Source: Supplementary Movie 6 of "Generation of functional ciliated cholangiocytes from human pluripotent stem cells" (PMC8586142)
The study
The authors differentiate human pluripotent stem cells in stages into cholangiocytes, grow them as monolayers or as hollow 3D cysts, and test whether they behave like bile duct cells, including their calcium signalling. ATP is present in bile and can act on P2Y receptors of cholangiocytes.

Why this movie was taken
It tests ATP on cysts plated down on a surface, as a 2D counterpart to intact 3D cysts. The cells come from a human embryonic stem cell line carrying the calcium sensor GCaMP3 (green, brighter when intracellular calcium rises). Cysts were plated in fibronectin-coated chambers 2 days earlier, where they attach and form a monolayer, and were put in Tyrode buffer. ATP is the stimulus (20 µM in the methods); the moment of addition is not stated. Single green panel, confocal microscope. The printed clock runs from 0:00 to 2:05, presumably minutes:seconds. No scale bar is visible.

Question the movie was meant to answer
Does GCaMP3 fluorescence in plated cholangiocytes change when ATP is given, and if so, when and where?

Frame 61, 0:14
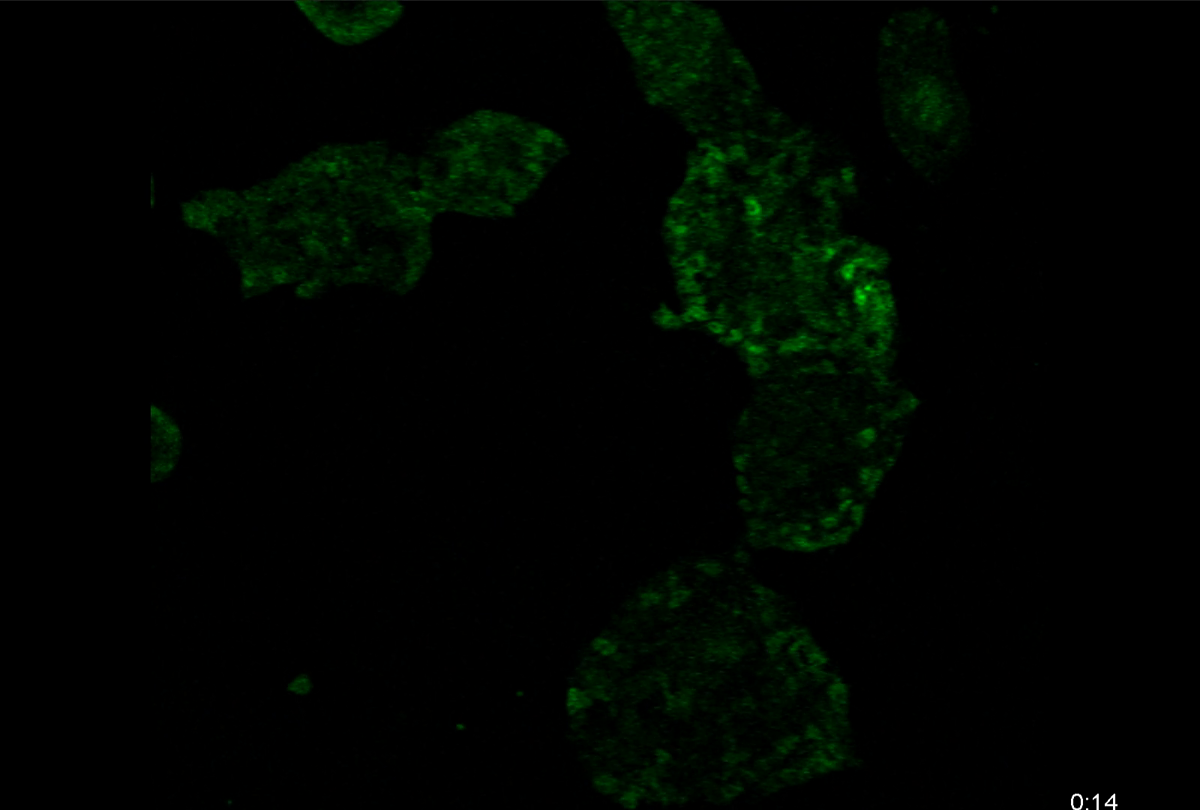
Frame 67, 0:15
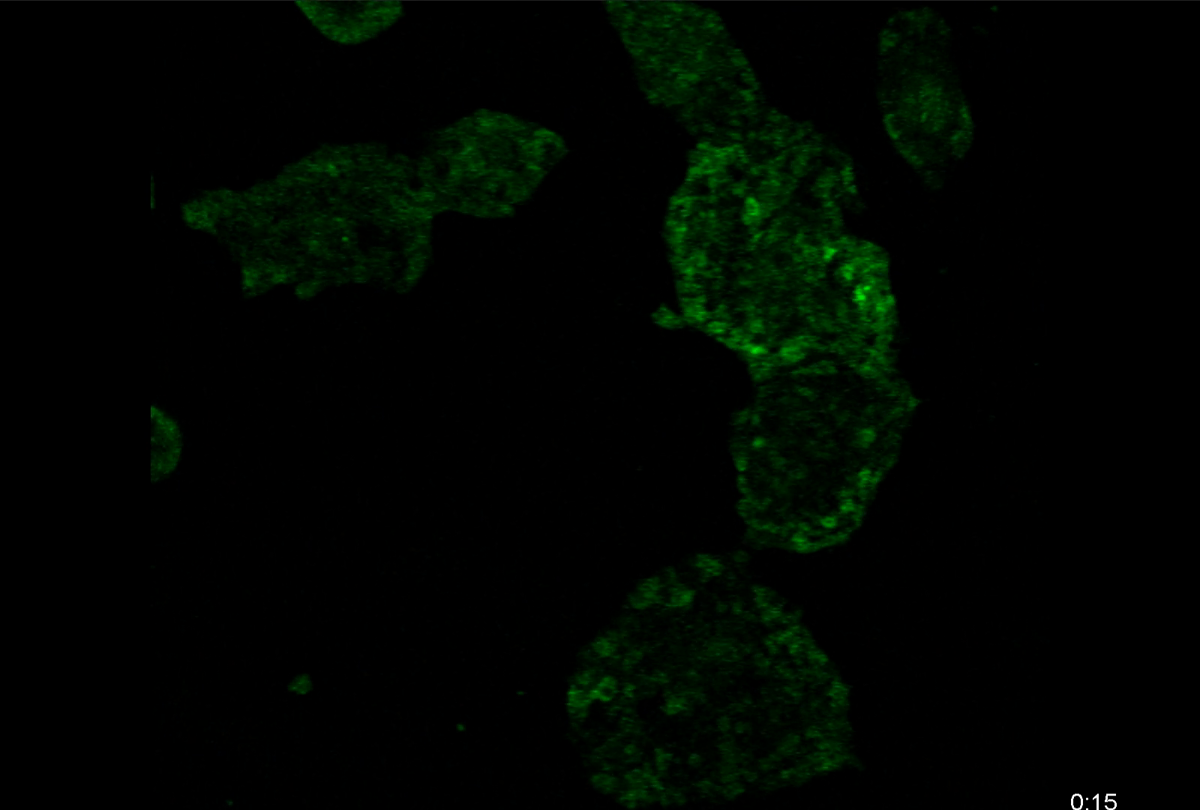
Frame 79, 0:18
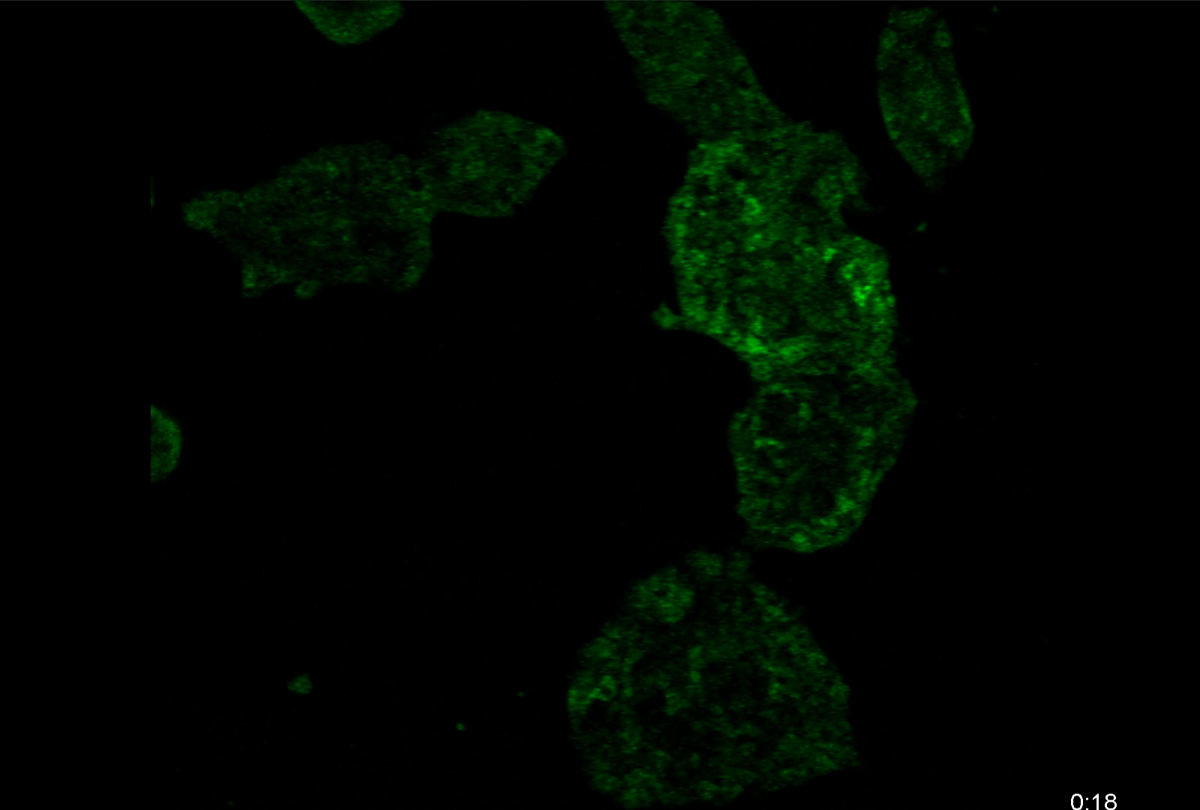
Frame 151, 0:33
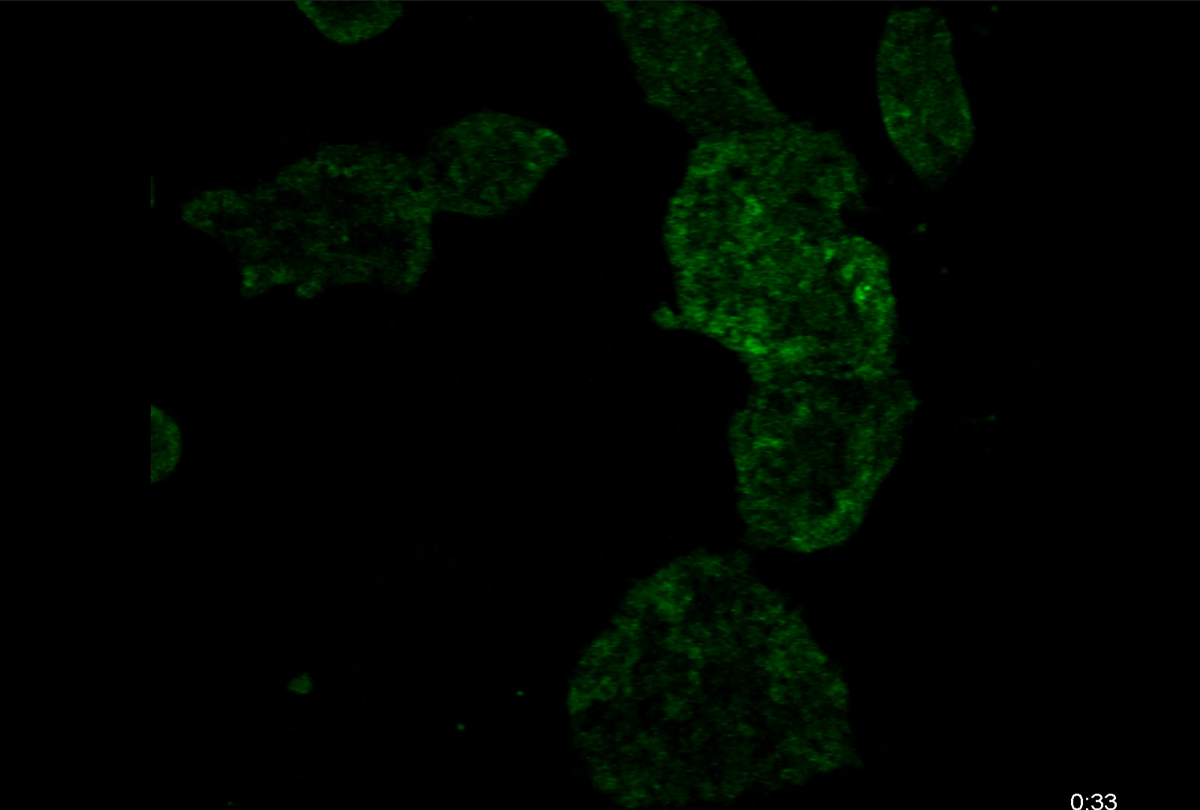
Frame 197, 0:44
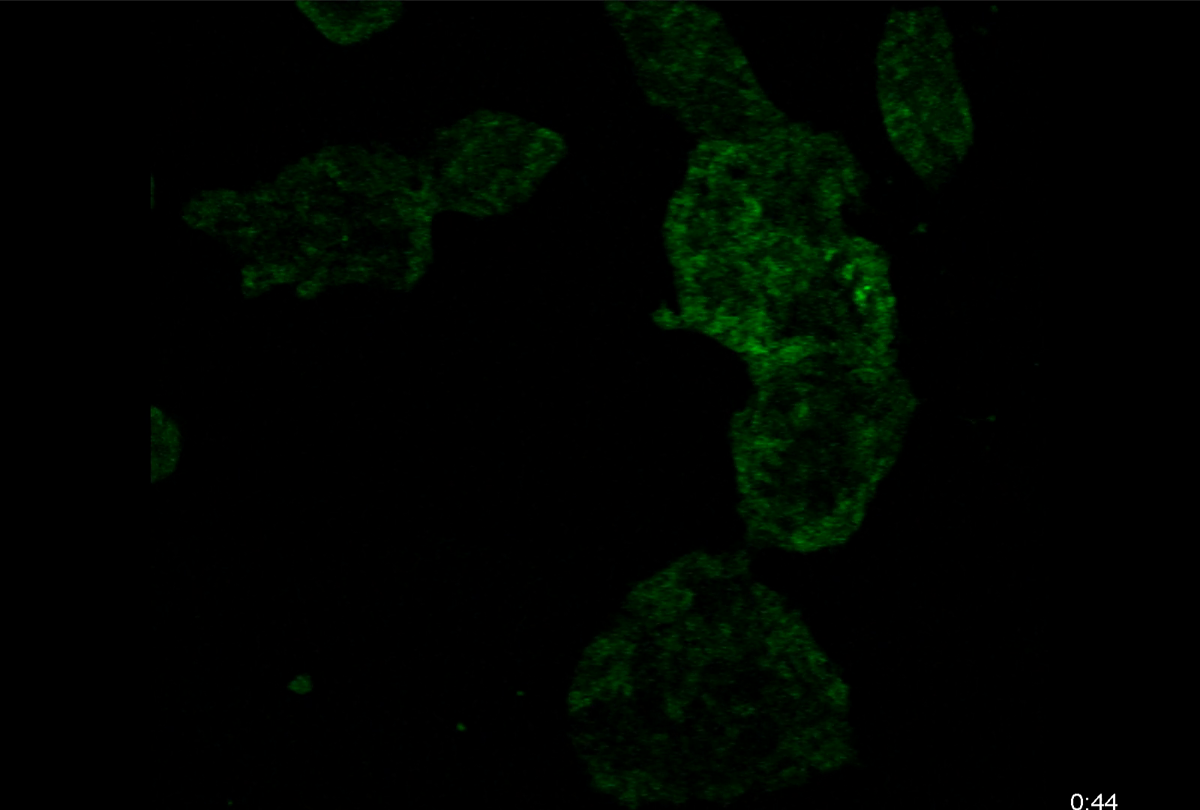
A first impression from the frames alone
A subcellular focus keeps flaring, and its intervals shorten while the surrounding cells recover. Seen, from the earlier notes: flares at about 0:14, 0:27, 0:48, 1:06, 1:22, 1:37, 1:48 and 2:00. After the first gap of about 13 s, the intervals run roughly 21, 18, 16, 15, 11 and 12 s. The focus dims to near rest between flares and recruits neither cell. Known: IP3-driven oscillations usually slow as stimulation declines. Inference: speeding up while bulk GCaMP3 falls is unexpected. It could mean store refilling, IP3 receptors recovering from calcium inhibition, or a junctional patch with its own purinergic drive. A membrane fold moving in and out of focus, perhaps in a regular mechanical rhythm, remains possible. The series is short and flare times are good to about 1 s.

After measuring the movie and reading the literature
One bile duct spot's calcium pulses speed up
After ATP is given, one roughly cell-sized spot in a sheet of lab-grown bile duct cells flashes eight times at shortening intervals while the sheet as a whole fades; 21 other spots also flash repeatedly at their own pace, and they show no shared tendency to speed up.

First, what could not be tested. The movie has one colour, one plane and no blockers, and no second plated ATP movie was available. Cell identity, axial movement and mechanism are therefore open, and the shortening rests on one spot.

The observation holds. A spot at x829, y367 is quiet before ATP and then flares eight times. After a first gap of about 13 s, the intervals are 20.6, 18.6, 16.0, 14.2, 12.4 and 11.3 s. Ring subtraction, half-rise timing and separate binning keep the order. Flares rise in 1-3 s and fall in about 4-6 s. Most, not all, troughs reach rest. Surrounding structure shifts by no more than 0.05 px. The centroid is fixed in six flares and displaced by 4-7 px in two.

"Subcellular" is not supported. The objects called cells are plated cysts that form a monolayer and measure 100-400 um on the figure's scale. The focus is about 11.5 um across at half amplitude. That suits one cell or a large part of one; without a membrane marker I put one cell at 75%.

It also has company. Of 155 sites, 22 have at least four peaks, against 0 of 775 surrogates made from slow trend plus noise. Their median diameter is 9.4 um and their mean pairwise correlation 0.03. Local flares recur in ATP-treated 3D cysts. The paper's whole-cyst traces average them into one smooth curve (Supplementary Fig. 14d).

The shortening is not a shared property. Of 12 sites with three or more later intervals, 6 lean shorter and 6 longer; only the focus has six later intervals, all falling. Single interval changes elsewhere were shorter 19 times and longer 12, and 6 of 9 sites in 3D lean shorter without being monotone, so a weak common tendency remains possible. Random ordering would give such a run at any site in 0.2% of trials, but the spot was picked for its pattern.

ATP-evoked oscillations in duct-type cells are known, and so are ways to speed them (PMC5310762). Early lengthening and slow drifts are known too (PMC10754692; PMC12373179). What is left is one case in a stem-cell-derived cholangiocyte sheet whose rhythm quickens as the tissue average falls. Rising drive, store refilling and reduced PLC feedback are all untested.

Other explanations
1. Patch within a cell at a junction, with its own drive (about 20%). For: compact, streak-shaped, at a lobe seam; 9-11 um at half amplitude may be less than a whole spread cell. Against: spots of the same size oscillate throughout the lobes, and the correlated area is 19-26 um.
2. Fold moving in and out of focus (<=3%). Against: surroundings move <=0.05 px, fast rise and slower decay, silent before ATP, neighbours out of phase. For: centroid differs in 2 of 8 flares; a purely axial local motion is untested.
3. Clock, gain or lamp artefact (<1%). Whole-field fast variation 0.7% against 54% at the focus.
4. Shared acceleration of all oscillators (about 10%). For: excluding the focus, single interval changes were shorter 19 times and longer 12 times; 6 of 9 sites in 3D lean shorter. Against: site trends split 6 to 6.
5. Cause of shortening: rising local drive, store refilling or calcium entry, or less calcium-dependent PLC activation. Not separable here.

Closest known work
Nearest: PMC5310762 (opened). Salivary duct HSY cells oscillate in calcium with ATP; stronger stimulation or an IP3 pulse speeds them, and blocking calcium-dependent PLC activation speeds them and lowers amplitude. Same: ATP-driven duct-type cells, frequency can rise. Differs: there the change was imposed. New here: progressive shortening after one ATP addition, in one spot of stem-cell-derived cholangiocytes.
PMC10754692 (opened): intervals often lengthen early. The focus lengthens once (13 to 21 s), then goes the other way.
PMC12373179 (opened): slow interval trends in HEK293 cells under prolonged carbachol; interval drift is known.
PMC13244296 (opened): asynchronous oscillations in an MDCK monolayer (6 cells), no ATP.
PMC8548913 (opened): mouse cholangiocytes, ATP as a health control; no oscillation passage found.
PMC6321159 (opened): cholangiocyte calcium review; only a reference matched.
PMC8496176: not in the open collection; P2Y-specific oscillations in hepatocytes, title only.

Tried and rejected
Common acceleration: not supported. In-plane motion, duplicate frames, saturation, gain flicker: rejected. Coupling to neighbours: none found; the flat 0.17-0.21 correlation in a check reflects shared slow trend and falls to 0.03 among the 22 sites in a check. Noise as the source of repeated peaks: rejected for four or more peaks (0 of 775). Flow movies as controls: weak. Checks failed for memory and were redone binned.

